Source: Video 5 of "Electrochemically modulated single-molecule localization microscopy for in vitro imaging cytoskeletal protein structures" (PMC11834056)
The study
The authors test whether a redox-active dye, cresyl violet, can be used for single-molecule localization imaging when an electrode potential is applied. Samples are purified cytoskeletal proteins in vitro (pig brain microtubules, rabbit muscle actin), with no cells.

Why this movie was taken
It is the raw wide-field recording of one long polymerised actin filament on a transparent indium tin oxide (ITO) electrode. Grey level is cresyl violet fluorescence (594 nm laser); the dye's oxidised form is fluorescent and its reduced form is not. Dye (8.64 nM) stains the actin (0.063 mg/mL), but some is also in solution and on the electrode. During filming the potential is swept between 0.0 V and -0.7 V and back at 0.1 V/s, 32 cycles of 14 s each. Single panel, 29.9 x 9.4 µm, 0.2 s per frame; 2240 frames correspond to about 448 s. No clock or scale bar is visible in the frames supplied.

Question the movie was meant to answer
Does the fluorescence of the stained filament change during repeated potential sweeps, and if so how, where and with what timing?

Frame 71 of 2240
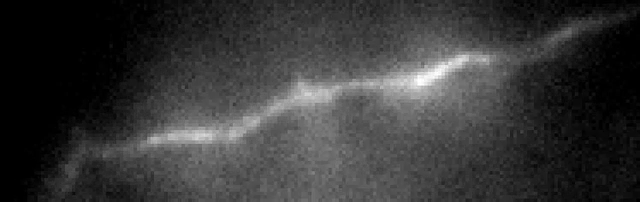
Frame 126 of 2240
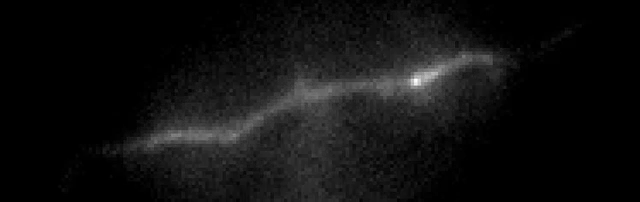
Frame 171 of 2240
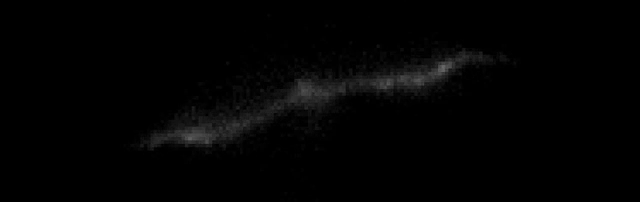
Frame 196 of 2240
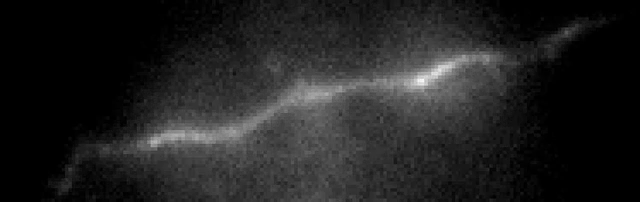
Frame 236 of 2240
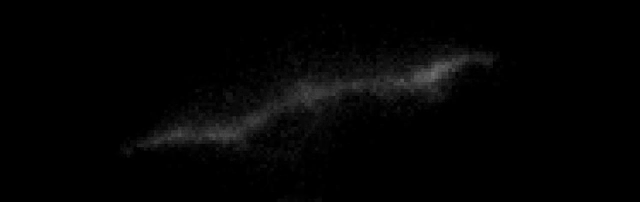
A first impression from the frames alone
The bright state recovers over dozens of redox cycles instead of bleaching. In the frames, the plateau drops after frame 1, then rises slowly: the notes measure about 18% on the filament and 25% in the haze from the second cycle to the end. In the kymograph the saturated band on the right stretch thickens with cycle number, and frame 2236 is brighter and broader there than frames 71 or 703. Established: continuous laser exposure normally lowers a fixed dye population. Inference: cresyl violet keeps arriving from solution, perhaps because each sweep renews the dye on actin and ITO, or reduction protects dye from bleaching for part of each cycle while supply continues. The haze rises proportionally more than the filament, so electrode adsorption may account for much of it. Illumination or focus drift is not excluded.

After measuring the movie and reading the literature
One stained filament brightens during repeated voltage sweeps
In one recording of one stained actin filament, the glow drops over the first few voltage cycles and then slowly climbs by about an eighth; the paper's own graph appears to show this, and the tests needed to tell fresh dye from a drifting lamp could not be made.

The tests that would name the cause, a laser power record, washout of free dye and the same filament held at constant potential, are not available. What can be judged is whether the brightening is there.

It is, in one recording of one filament. Cresyl violet on actin fluoresces at one end of each voltage sweep and goes dark at the other. The bright state drops over the first three cycles, then climbs to 6-8% above its starting level. All 16 cycles of the second half exceed the early ones, and the rise appears in 13 of 13 stretches of filament. After subtracting local haze the direction holds in 13 of 13, but only 10 are individually clear. The gain net of haze is about 13%. The filament neither moves nor widens enough to explain it.

The first reader's second point, that haze gains more, is largely a display effect. Dark values are clipped to zero, which exaggerates percentages in dim areas. Allowing a plausible hidden pedestal, filament and haze gain almost equally; photon noise suggests a smaller pedestal, so a modest excess in haze remains possible.

The cause is untested. A common gain suits a drift in illumination or collection. It also suits slow dye supply if bound and diffuse dye grow together. Measures of single-spot brightness and fluctuation, which could separate these, are too noisy.

Other movies give little support to redox cycling as the driver. Of three other swept movies, one rises weakly (S6), one is flat (S4, same stated concentrations) and one falls (S1). S6 is a distinct field, confirmed with positive controls, and its unswept partner S7 falls by 3-9%. That single pair is the only hint of a redox effect, and S6's rise is mostly diffuse. S3, an unswept microtubule, itself brightens, although that spot also drifts.

The paper already shows most of this. Figure 5C's crests rise by about 12% by eye. The caption and text disagree on which structure it plots; its trend follows this filament and not the other actin movie, but finer fluctuations do not settle it. The text calls the signal stable. Figure 3C shows a rise without sweeping. Supply of fresh dye against bleaching is familiar from exchangeable labels. What is left is a small quantified drift, already plotted and of unknown origin, of low interest unless repeated with a power log and swept and unswept runs in both orders.

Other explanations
1) Excitation power, beam position or collection drift, about 43%. For: common gain, correlated fluctuations, smooth left-right gradient, dark-phase residual on the filament rising too (12.5 to 18.8 grey, clipped), haze variance x1.107 +- 0.039, last-quarter dark-phase spots brighter (372 +- 13 against 337 +- 19, 333 +- 12, 343 +- 10). Against: plateau blink events show no trend (154, 169, 171, 157, n = 92) and filament excess variance ratio is 0.95 +- 0.23, neither precise enough to exclude 13%; photon-transfer slope does not rise (0.244, 0.270, 0.232), though a power change would not be expected to alter it. S4 shows no such drift, but it is a separate recording. 
2) Redox sweeping renews or protects dye, about 8%. For: 1 swept/unswept pair on one filament, S6 rising 5-11% (low-intensity pixels 24%) and S7 falling 3-9%. Against: 2 of 3 other swept movies do not rise (S4 flat; S1 falls 14-16%); S6's contrast gain is 1.020 +- 0.024 with offset 8.5 +- 1.8, so mostly diffuse; S3 rises unswept. 
3) Focus drift, saturation or phase aliasing as sole cause, under 5%; remaining probability unassigned. 
Separately, the haze/filament difference is about 75% likely to be mainly black-clipping.

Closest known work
PMC11834056 (opened): nearest. Same experiment; Figure 5C apparently plots the rise and the text calls it stable; Figure 3C plots a rise without sweeping. Left as new: only the quantification (about 13%, after an early dip), its presence in haze, and the clipping correction. 
PMC8651516 (opened, passages): exchangeable membrane dyes avoid bleaching by exchange. Same principle of supply against bleaching; no electrode, different target. 
PMC7986781, PMC9912333, PMC6972974 (not opened; abstracts): exchangeable labels resist bleaching. 
PMC5687005 (not opened): dye binding to DNA from solution against bleaching. 
Searches on cresyl violet spectroelectrochemistry, electrochemical blinking control and dye accumulation on ITO found nothing closer.

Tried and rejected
Fixed 70-frame bins mis-sampled late cycles; discarded. Spot brightness, blink-event size and excess variance could not settle a 13% effect. Photon transfer and affine regression disagree on the pedestal (52-63 against about 85); both are reported. The first S6 matching had no control; repeated with positive controls recovered at r = 0.97 and 0.99 at the right place, while S6 gave 0.28 and 0.20, within the nulls, so S6 is a separate field or recording. Only every fourth frame of S5 was available.

